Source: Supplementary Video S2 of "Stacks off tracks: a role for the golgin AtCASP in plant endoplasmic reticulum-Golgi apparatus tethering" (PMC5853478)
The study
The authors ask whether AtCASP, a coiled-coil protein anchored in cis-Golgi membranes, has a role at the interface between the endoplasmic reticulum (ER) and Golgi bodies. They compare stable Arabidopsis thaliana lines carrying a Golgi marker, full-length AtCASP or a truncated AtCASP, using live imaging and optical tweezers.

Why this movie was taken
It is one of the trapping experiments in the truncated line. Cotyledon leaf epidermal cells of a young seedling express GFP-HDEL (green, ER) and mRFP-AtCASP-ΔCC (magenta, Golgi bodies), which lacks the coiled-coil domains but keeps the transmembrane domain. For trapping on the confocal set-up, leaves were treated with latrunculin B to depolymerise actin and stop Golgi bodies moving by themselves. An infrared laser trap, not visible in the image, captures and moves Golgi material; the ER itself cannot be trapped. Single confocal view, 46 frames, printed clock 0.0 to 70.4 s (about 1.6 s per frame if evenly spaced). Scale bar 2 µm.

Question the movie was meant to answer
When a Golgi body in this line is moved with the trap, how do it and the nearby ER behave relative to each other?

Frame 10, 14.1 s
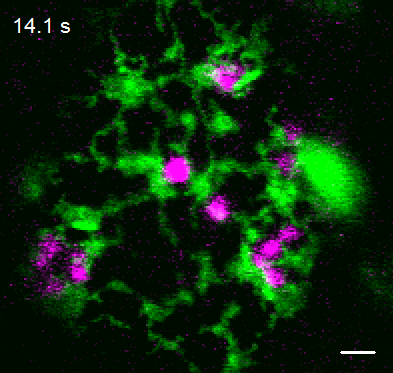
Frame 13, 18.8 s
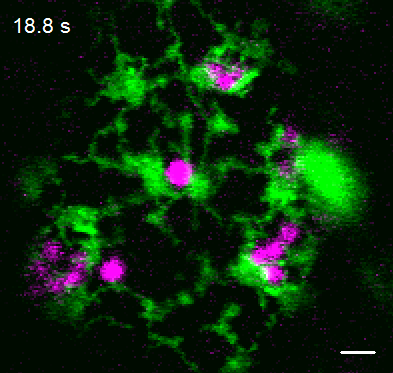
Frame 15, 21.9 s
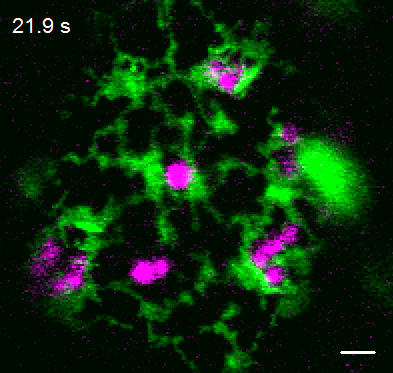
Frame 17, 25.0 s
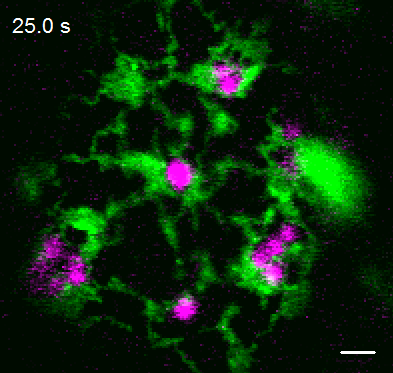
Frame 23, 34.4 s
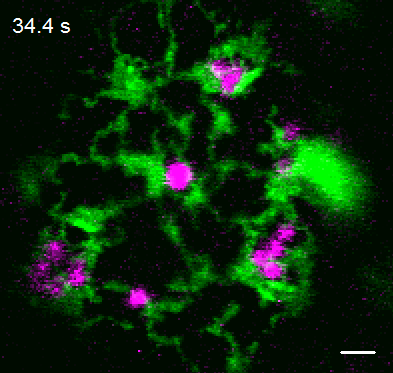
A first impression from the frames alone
An ER tubule follows the trapped Golgi body across a visible gap, starting only after the body brushed it. Seen: the tubule keeps its place until the body brushes its tip at 15.7 s. By 21.9–25.0 s it swings and lengthens in nearly the body's direction, with its tip about 0.5–1 µm short. It then joins the ER patch near the lower-right group as the body leaves. A neighbouring free tubule stays still, which argues against general cytoplasmic drag. Known: trapped plant Golgi bodies normally pull ER that stays at the body. Inference: force may cross the gap through a long flexible tether, ER too thin to detect, or ER membrane poor in lumenal GFP-HDEL. The delay after contact could be the time a slack tether takes to become taut. Independent microtubule-based growth remains possible because only a few positions match.

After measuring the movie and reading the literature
ER strand trails trapped Golgi across a gap
In one filmed event, an arm of endoplasmic reticulum came out and trailed a laser-dragged Golgi body about half a micrometre behind its edge for about three seconds; the authors already show and discuss this event, and the arm does not begin as the thin tubule the Golgi body had touched.

The tests that would name the cause (microtubule removal, ER membrane marker, oscillating trap) cannot be run on this movie. What follows is one event in one cell.

In this line the trapped Golgi body carries a truncated AtCASP, and the question was whether ER still follows it. The first reader saw a free tubule trail the body across a dark gap after being brushed by it. The trailing is real but brief, and its beginning was misread.

The field does not drift. In three frames (14-16) an ER arm trails with its tip 0.51-0.71 µm from the body's edge. Four of five steps point the body's way; four alone look exceptional (1 of 42 windows), all five do not (12 of 41). Neighbouring ER stays put.

The arm does not begin as the brushed tubule, which keeps its place at frames 12-13 and is a separate prong at 14. A thicker arm appears beside it in one step at frame 13, with the body 3.4 µm away. The slack-tether delay thus loses its main support. The apparent tip at 25 s includes a speck present earlier; without it the arm advanced 0.5 µm while the body moved 1.8 µm. It then joined ER already there.

Is the arm linked to the body at all? Across the movie, 14 of 24 large new ER patches lie within 2 µm of the body, against at most 7 when its track is shifted in time. Yet eight come from an obvious contact pull and three from this arm; without them it is 3 of 11. The ER also remodels far from the body. I put a hidden physical link at about 50%, independent extension at 25% and drag at 20%. The gap holds little GFP, but the black floor is clipped. Later close passes evoke no clear following, though the arm was then anchored at both ends.

One of four other movies repeats it: S5, same mutant. S1 (mutant) and S4 (full-length) show detachment without obvious trailing; the S3 control keeps ER at the body.

The paper already reports this event. Fig. 3b marks the arm at 20.4-23.5 s as a second ER tubule mirroring the Golgi body with a gap. Table 2 counts four such cases in mutants and none in controls; the Discussion invokes further tethers. What remains is a caution: this one event is weaker evidence of pulling across a gap than it looks.

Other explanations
1. Independent ER extension (actin is depolymerised; microtubule growth or relaxation of the sheet), about 25%. For: starts at a distance, first step mismatched, ends on ER already there; 7 of 24 large ER changes occur over 5 µm from the body, so the ER does remodel alone. Against: nearness of large changes to the body beats every time shift, though mostly through contact pulling. Needed test: oryzalin; cannot be run here.
2. Cytoplasmic drag or strand/tonoplast deformation, about 20%. For: needs no tether, allows a gap and also predicts ER change near the body. Against: neighbours stay within 0-3 px; 4 later pass frames (25-26 at 1.25-1.31 µm, 33-34 at 1.88-1.92 µm) evoke no clear following, but the arm was then anchored at both ends, so this control is imperfect.
3. Trap acting directly on ER or an unlabelled particle, about 5%. Authors report ER cannot be trapped.
Drift and splicing rejected; scan skew of roughly 0.1 s is too small (inference). ER moving into focus could explain the one-frame brightness rise and is not excluded.

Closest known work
PMC5853478 (source, opened) is nearest: same event, same gap, same inference of residual tethers. All that is left as new is frame-level correction: which ER moves, how briefly it follows, where it ends. PMC5853868 (Insight; passages opened): AtCASP anchoring and possible membrane continuity; no new gap data in the passages read. PMC4809892 (passages opened): trapped Golgi remodels ER, which can hook at anchored regions; contacts bridge gaps up to 30 nm, far below this one. PMC7218140 (passages opened): cites AtCASP tethering and rare Golgi detachment. PMC7606470 (abstract only): ARK1 moves ER with microtubule plus ends, an actin-independent route for rival 1.

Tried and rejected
Whole-field drift and repeated frames: none. Template shifts of neighbouring ER: useful early; thin-neighbour matches fail after frame 14 and were not used. Direction match: 1 of 42 windows for frames 14-18, but 12 of 41 for 13-18. GFP in the gap with thin tubules as positive control: little signal, limited by clipping; 28% at frame 16 may be tip blur. Small ER changes (>=60 px) scatter widely: 53 of 270 near the body, 217 not. A first run of that test had its output cut off, so it was rerun. Body area as a count of trapped Golgi bodies: too focus-dependent.

